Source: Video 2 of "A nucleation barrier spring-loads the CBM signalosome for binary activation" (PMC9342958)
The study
The authors ask how the CBM signalosome, which controls NF-κB activation in immune and other cells, is assembled. They use yeast and human cell lines, FRET-based cytometry, a single-cell NF-κB reporter and optogenetics.

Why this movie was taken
It belongs to an experiment that uses light, rather than a natural stimulus, to act on the CARD domain of CARD9 while BCL10 is watched. Cells are living human HEK293T BCL10-knockout cells given back BCL10-mScarlet at about the endogenous level. They also express CARD9 CARD fused to miRFP670nano (near-infrared fluorescent protein) and Cry2clust, a plant photoreceptor variant designed to self-associate reversibly under blue light. Top panel (grey): CARD9 CARD fusion. Bottom panel (red): BCL10-mScarlet, same field. The methods give a 1 s pulse of 488 nm light and imaging every 2 min at 37°C; the exact moment of the pulse is not marked in the frames seen. Printed clock: 0 to 46 min. Scale bar 10 µm.

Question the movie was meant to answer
Does the distribution of each protein change after the blue-light pulse, and if so when, where and for how long?

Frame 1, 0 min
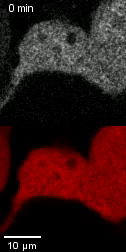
The CBM signalosome is at rest here: both the CARD9 CARD fusion and BCL10 are spread through the cells, with no bright clusters or filaments resolved in either protein. From other work, CARD9 in myeloid cells is held inactive by contact between its CARD and coiled coil until upstream signals release it. Its CARDs then form a template on which BCL10 polymerises through its own CARD, and BCL10 brings in MALT1, leading to IKK and NF-κB activation (PMC6624267).

This experiment bypasses the receptor and the autoinhibition. Cry2clust should draw the attached CARDs together under blue light and let them part again in the dark, so the test is whether a brief CARD seed is enough to make BCL10 assemble, and whether BCL10 assemblies outlast the seed.

The central cell, with its thin process, and its larger neighbour contain both proteins. The cell at the left edge has only about a quarter of the central cell's CARD fusion and about 60% of its BCL10, so both seed dose and BCL10 supply vary between cells. Rounded areas in the central cell exclude both proteins and are probably nucleoli or vacuoles. The even BCL10 suggests that unclustered CARD, at this level, has not set off visible assembly, although oligomers too small to resolve could be present. Whether the pulse has already been given cannot be told from this frame.

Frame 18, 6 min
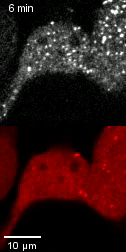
CARD seeding comes first, and BCL10 assembly follows after a lag. By 2 min the CARD9 CARD fusion has condensed from an even pool into many puncta in both well-expressing cells and along the thin process, so the pulse probably fell between the 0 and 2 min images. BCL10 is still smooth then. Its first distinct puncta appear at 4 min, and by 6 min there are several, mostly coinciding with CARD clusters, as at the upper edge of the central cell and near its border with the neighbour.

The CARD clusters are already thinning by 6 min, notably in the lower part of the neighbour, where diffuse signal is returning; Cry2clust is probably reverting in the dark, though clusters may also leave focus. BCL10 puncta are meanwhile increasing.

Most CARD clusters have no visible BCL10 partner, and the CARD-poor left cell has no BCL10 puncta. This fits a nucleation barrier that clustered CARD lowers, with only some seeds succeeding. Whether BCL10 outlasts its seeds remains open.

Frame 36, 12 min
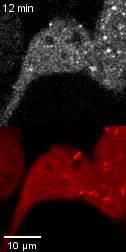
BCL10 assembly is now separating from its trigger: the CARD seeds are dissolving while BCL10 polymers persist and grow. In the central cell and its process, CARD clusters are still plentiful at 8 min but sharply fewer by 10 min, and by 12 min the fusion is mostly diffuse again, as expected if Cry2clust reverts in the dark. The neighbour keeps more bright clusters, perhaps because its seeds began larger.

Over the same minutes, the BCL10 punctum at the central cell's upper edge lengthens into a rod of about 2-3 µm, and short rods multiply near the border and in the neighbour. Some, such as those low in the neighbour, have no clear CARD partner. This fits CARD being needed to nucleate BCL10 but not to extend it, with growth probably fed by the still-abundant soluble BCL10.

Some CARD stays near the upper rod's outer end and in the border assemblies, so seeds may be partly retained by BCL10. The CARD-poor left cell still shows no BCL10 assemblies.

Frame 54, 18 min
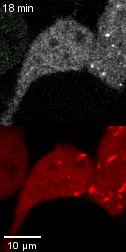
BCL10 polymers are now sustaining themselves as the CARD trigger fades. The central cell's last CARD puncta, along its edge at 14 min, are essentially gone by 16 min, and the neighbour drops from many clusters to about five by 18 min. Yet the central cell's upper BCL10 rod persists after the CARD focus at its outer end disappears, so a visible CARD cluster is not needed to maintain it, although CARD too sparse to resolve could remain.

The neighbour's BCL10 is still growing, and here one seed can be followed with its product: a BCL10 punctum sitting on a CARD cluster at 12-14 min becomes a rod of about 3 µm by 18 min, with the CARD focus left near one end. That is the geometry expected if BCL10 extends in one direction from a CARD template, as purified CARD9-BCL10 filaments do (PMC6624267). Most surviving CARD foci lie on or beside BCL10 assemblies, including those at the border, suggesting that polymer bound to a seed slows its dispersal, though larger seeds might simply last longer.

Small BCL10 puncta also appear inside the central cell without CARD partners; they could be late nucleation, fragments or polymers drifting into focus. Diffuse BCL10 remains available for growth. The CARD-poor left cell still forms no assemblies.

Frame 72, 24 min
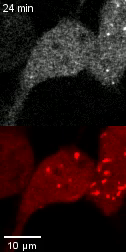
BCL10 assembly now runs largely without its trigger: polymers persist, and probably still extend, in a cell whose CARD fusion is almost entirely diffuse again. The central cell's upper rod spans about 3 µm at 20-22 min with no CARD focus on it, although part of that gain may be a dim end tilting into focus. By 24 min it is a compact body, so it has probably turned end-on or folded rather than disassembled. Interior BCL10 puncta brighten there too, while the lower-edge rod fades, perhaps leaving the focal plane.

In the neighbour, BCL10 assemblies rise from about seven or eight to a dozen, clustered toward the border. New nucleation, fragmentation or drift into focus could each contribute. The border assemblies have lost the CARD foci they carried at 18 min, whereas the neighbour's upper rod keeps the same CARD focus throughout, so retention of seed differs from one polymer to the next. The few CARD foci that remain are mostly on or close to BCL10.

The CARD-poor left cell remains smooth, so time and light exposure alone have not triggered visible assembly there. Because it also holds less BCL10, its silence cannot be put down to CARD shortage alone.

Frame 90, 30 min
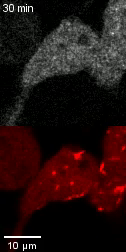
BCL10 polymers now persist almost entirely without clustered CARD, and they are reorganising into larger, more complex bodies. The neighbour's CARD foci dwindle from about five at 24 min to one clear focus at 28 min, with a fainter one beside the large BCL10 body; only the first is left, faintly, at 30 min. It is the seed that has stayed with the upper rod since that rod was a punctum, and the rod is itself dimming. By 30 min the brightest BCL10 bodies carry no CARD focus, so retained seed does not explain which polymers last.

In the central cell, the compact upper body regains arms at 26-28 min and points one along the cell edge by 30 min, supporting reorientation or folding at 24 min over disassembly. The lower-edge rod also returns, as a thin strand of about 5 µm following the membrane; some of this is refocusing, some probably growth.

The neighbour shows fewer separate rods but thicker bodies, perhaps from bundling, though rods leaving focus could also lower the count. Diffuse BCL10 has dimmed by nearly 40% since the start, but equally in the CARD-poor left cell, which is still smooth. Bleaching is therefore the likelier reason, and no draining of the soluble pool into polymer can be shown yet.

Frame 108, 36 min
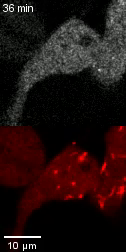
BCL10 polymers are now being remodelled rather than lost, about 35 min after the probable pulse and with CARD almost entirely diffuse. In the lower neighbour, loop-like bodies at 32 min give way to curved strands at 34 min and a branched body by 36 min, next to a filament reaching toward the large assembly. Flexible filaments probably bend, bundle and join, though drift through the focal plane contributes. The central cell's membrane-hugging strand becomes beaded, then mainly two bodies, by breakage, buckling or partial defocus. A small BCL10 body also appears at this cell's tip.

The neighbour's CARD focus brightens on its BCL10 rod at 32 min and is gone at 34 min; the rod partly returns at 36 min without it. It had stayed with that rod for more than 20 min, far longer than most CARD clusters lasted. Another small CARD focus now lies at the branched body. Retained seed or refocusing is likelier than renewed clustering, as CARD elsewhere stays diffuse.

The CARD-poor left cell still lacks assemblies.

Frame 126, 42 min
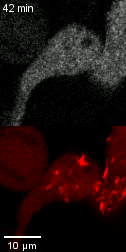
BCL10 polymers persist and keep rearranging about 40 min after the probable pulse, while CARD is diffuse almost everywhere. In the central cell, the upper body fills out by 40 min into a compact star about 2-3 µm across with short arms, as if filaments had bundled or collapsed around a shared centre; growth from soluble BCL10 may contribute. In the lower neighbour, short curved strands come to form a loose meshwork, and the rod at its border thins into a filament running along the cell edge.

The central cell's lower-edge bodies vanish between 36 and 38 min, and other bodies and a short rod near the base of the process appear by 40 min. With the cell's pointed tip rounding and retracting by 1-2 µm, cell movement through the focal plane explains this turnover better than disassembly and fresh nucleation.

The lower neighbour's CARD focus fades at 38 min, returns at 40 and is gone at 42, so it is probably a residual seed drifting in and out of focus. The CARD-poor left cell remains without assemblies.

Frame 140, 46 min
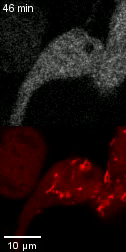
BCL10 polymers end the movie still assembled, more than 40 min after the probable pulse, with no distinct CARD focus left in either responding cell. They are still changing shape: the central cell's star opens by 44 min into a ring with a dim centre, which persists at 46 min. The neighbour's border filament forms a smaller loop by 46 min. Flexible filaments probably curl or close on themselves, though rotation could expose an existing gap.

Near the base of the process, a short rod becomes a branched strand reaching toward a row of bodies, through joining, growth or refocusing. The area of assembled BCL10 in focus grows from about 17 to 23 µm² in the central cell while it shrinks in the neighbour, so the moving focal plane shares responsibility. Diffuse BCL10 has fallen to about half its starting level in both responding cells and to about 60% in the polymer-free left cell: most of the loss is probably bleaching, with at most a modest share drawn into polymer.

Overall, transient CARD clustering was followed by BCL10 assembly that outlasted it, consistent with a nucleation-limited, self-sustaining switch. The still-smooth CARD-poor cell fits CARD dependence, but it is one cell with less BCL10 as well, and NF-κB output is not shown here.

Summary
The CBM signalosome behaves here like a switch held off by a nucleation barrier. At 0 min the CARD9 CARD fusion and BCL10 are both diffuse, so soluble BCL10 coexists with unclustered CARD without visible assembly; in other work, too, CARD9 CARD nucleates BCL10 only when it is multimeric (PMC6624267). By 2 min Cry2clust has gathered the CARDs into many puncta in the two well-expressing cells. BCL10 follows at 4-6 min, with about two-thirds of its bright first puncta on CARD clusters, then by 12 min as rods of 2-3 µm. The clustered share of CARD halves in about 5 min in the central cell and 7 min in its neighbour, where a few foci linger to about 40 min. BCL10 assemblies nevertheless persist, increase and reorganise into branched, looped and ring-like bodies through 46 min, probably by templated growth from soluble BCL10 plus bundling and bending. Diffuse BCL10 falls by about half, but by almost 40% in the polymer-free left cell too, so bleaching probably explains most of it. That CARD-poor cell never forms visible BCL10 assemblies. From other work, such polymers recruit MALT1 and activate NF-κB; neither is shown here. In the study's companion movie of cells given PMA, two cells that fill with BCL10 puncta have nuclear p65, while a bright cell without puncta keeps p65 cytoplasmic.

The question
Yes, both proteins redistribute, and the movie answers clearly for order and persistence. CARD clusters throughout the responding cells and the thin process by 2 min, then returns to diffuse (mostly by 12-16 min in the central cell, later in the neighbour; no distinct foci at 46). BCL10 assembles from 4 min, at the cell edge, near the border and inside the cell bodies, and remains assembled at 46 min. The answer is partial for exact timing, because the pulse is unmarked and sampling is every 2 min, and for BCL10's final lifetime, because the movie ends first. Causation by CARD is supported by sequence and early overlap. The CARD-poor cell adds little, because it has only about 60% as much BCL10 as the central cell, and there is no unilluminated or Cry2clust-only control.

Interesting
1. The thin process contains early CARD clusters and BCL10, yet no clear BCL10 polymer appears along it. It holds only three to five CARD clusters, and the cell bodies make roughly one early BCL10 assembly per ten clusters, so none would be expected by chance. A real local resistance cannot be claimed; test with local illumination and volumetric imaging, scoring nucleation per seed.

2. In the neighbour, one CARD cluster carries a BCL10 punctum from about 6 min, sits at one end of the rod that grows from it by 18 min, and stays with it to 32 min, several times the usual CARD cluster lifetime. Growth from one end fits the one-directional templating reported for CARD9 and BCL10 (PMC6624267). Polymer may slow seed dispersal, but large seeds simply lasting longer is equally possible. Low confidence; compare CARD cluster lifetimes with and without BCL10, or with polymerisation-deficient BCL10, matching cluster size.

3. BCL10 rods become strands along the cell edge, branched bodies and a ring. Filaments may bundle, join or be bent by the cortex, perhaps changing access for MALT1. Fairly sure the shapes change, unsure how, because cells move through focus; test with fast 3D or super-resolution imaging, photobleaching, labelled MALT1 and actin disruption.

